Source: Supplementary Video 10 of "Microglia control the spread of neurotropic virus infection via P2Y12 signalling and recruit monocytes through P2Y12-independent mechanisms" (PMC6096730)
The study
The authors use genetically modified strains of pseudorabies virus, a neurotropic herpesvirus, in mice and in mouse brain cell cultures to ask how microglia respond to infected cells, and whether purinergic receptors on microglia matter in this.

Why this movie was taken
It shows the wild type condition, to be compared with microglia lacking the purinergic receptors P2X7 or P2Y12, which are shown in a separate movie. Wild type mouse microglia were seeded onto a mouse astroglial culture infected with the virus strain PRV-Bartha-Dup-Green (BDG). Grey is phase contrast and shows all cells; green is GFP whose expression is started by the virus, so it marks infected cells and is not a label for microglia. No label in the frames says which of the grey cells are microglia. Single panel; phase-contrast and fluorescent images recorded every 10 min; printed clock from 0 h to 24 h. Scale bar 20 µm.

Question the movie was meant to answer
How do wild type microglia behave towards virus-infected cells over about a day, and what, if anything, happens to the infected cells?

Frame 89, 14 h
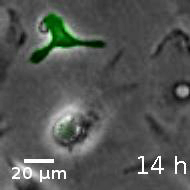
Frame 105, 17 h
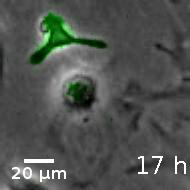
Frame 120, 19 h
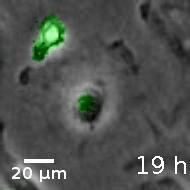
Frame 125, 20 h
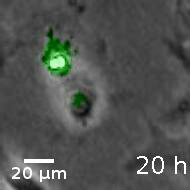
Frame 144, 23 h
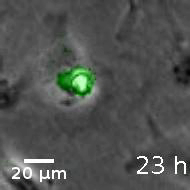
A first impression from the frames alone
Both captured cells collapse abruptly, each roughly four to five hours after being drawn in. Seen: the first loses about nine-tenths of its GFP within 20 minutes after roughly 5 h of contact, and the second collapses in one 10-minute step about 4 h after it starts being drawn in. The first had already been round and stable for about 7 h before capture, while the second had only just rounded. Inference: time since capture matches between the two better than time since rounding, which hints that contact hastens death. Late viral lysis at similar infection ages cannot be excluded, since infection times are unknown and n is 2.

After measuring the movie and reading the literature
Captured infected cells collapse suddenly, without fixed delay
In two movies, three of three virus-infected cells drawn in by microglia stayed bright for hours and then suddenly lost glow and shape (two almost fully, one partly), but the wait ranged from about 3.5 to 9 hours, so the apparent four-to-five-hour timer does not hold up, and whether capture causes the collapse is untested.

The test that would settle cause, rounded infected cells followed without microglia, is absent from these movies, so whether capture hastens death cannot be told. What is seen is sudden collapse after capture in three of three captured cells, two almost complete and one partial.

The first cell is clear. It rounds by about 2 h and is pulled against the flat grey cell, the microglial cell by its behaviour and the legend, between frames 57 and 58. It stays bright for 4.7-4.8 h, then falls to half its green at frame 86 and about a tenth at frame 87. Its phase-bright rim goes in the same frames and a granular ghost stays on the microglia. Neighbour and background do not change. Joint loss of GFP and refractility suggests membrane rupture, but no dye reports it. The ghost's green later rises somewhat (10,820 to 14,915), so it is not steady fading.

The second cell rounds at about 20 h, is drawn in from frames 124-126 and holds constant green to frame 145. At frame 146 the ball's green halves; by the end about two thirds is lost, but a bright core remains three frames later when recording stops. The delay is about 3.5 h.

The companion movie gives a third case. A P2X7-deficient microglial cell draws in an infected cell at about 1.5-1.8 h; about 8.8 h later, between frames 64 and 65, it loses about 98% of its green with its bright disc. The suddenness repeats; the delay does not. Only one of three fits four to five hours. From rounding the delays are about 12.4, 4.1 and 9.8 h, so capture is hardly the better clock.

Two of two uncaptured GFP-positive cells did not collapse, over about 20 h and 12 h, but both were flat whereas all three that collapsed had rounded. Infection stage and capture are confounded. The paper's printed P2Y12-/- stills also look less green late, unlike the movie panel. Supplementary Fig. 6 shows late infected neurons with little GFP admitting propidium iodide, and lytic death is known in herpes-infected neural cells, so viral lysis stays a serious rival; unreduced astrocyte viability at 24 h speaks only weakly against it.

Fig. 4q prints stills spanning both the first and third collapse, and the text reports phagocytosis, but in what I read neither times it nor notes its abruptness. Killing by engulfment and hours-long survival inside another cell are known. New here are only three timings and the abruptness.

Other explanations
Probabilities overlap because readings can combine. (1) Late viral or gasdermin-type lysis that would have happened without microglia: about 45%. For: all three had rounded before or at capture; Suppl. Fig. 6 shows late infected neurons with little or no GFP taking up PI. Against: 2 of 2 uncaptured cells survive, but flat; astrocyte viability unreduced at 24 h, weak. (2) Acid quenching of GFP in a maturing phagosome as sole cause: about 15%. For: the remnant stays on the microglia and GFP is acid-sensitive (established knowledge). Against: the phase-bright ring vanishes in the same frames. (3) Microglia tearing pieces off: about 10%. For: cell 2 keeps a bright core beside a dim green blob that slowly gains green (mean 46 to 62); at frame 86 a green bud sits beside cell 1. (4) Artefact of focus, bleaching, exposure or clipping: under 5%; neighbour unchanged, no duplicate frames.

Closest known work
Nearest opened: PMC6096730 (source): same movies, phagocytosis reported and pictured; left as new is only the timing (3.5-8.8 h) and the abruptness, in 3 cells. PMC3481398 (opened by keyword): microglia kill viable neurons by phagocytosis; uninfected inflamed cultures, no single-cell kinetics in passages read. PMC5624876 (opened by keyword): entosis, live cells inside another cell degraded after hours (stages about 1, 7, 3, 3 and >24 h); tumour cells. PMC10548179 (opened by keyword): HSV-2 gasdermin E lytic death with ballooning at 16 h in neuron-like cells without microglia; supports the lysis rival. PMC9674339 (opened by keyword): microglia engulf apoptotic neurons one at a time; targets already dying. Abstracts only: PMC4336556 (phagoptosis via P2Y6), PMC11264637 and PMC10438464 (microglia phagocytose HSV-infected neurons).

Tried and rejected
Duplicate or spliced frames: none. Exposure or bleaching: neighbour and background unchanged at collapse. Fixed 4-5 h delay: 1 of 3 fits; rejected by cell 2 (about 3.5 h, partial) and cell 3 (about 8.8 h). Fixed delay from rounding: also poor (about 12.4, 4.1, 9.8 h). Delay from GFP onset: unusable for cell 1 (green at frame 1) and cell 3 (clipped white; green from frames 7-9). MOESM6, 8 and 10 as controls: uninformative. MOESM7 and MOESM9 not opened. P2Y12-/- panel: no collapse, but green in early frames fluctuates (largest log fall -0.54 at frame 3) and the cell is flat, so it is a weak control.

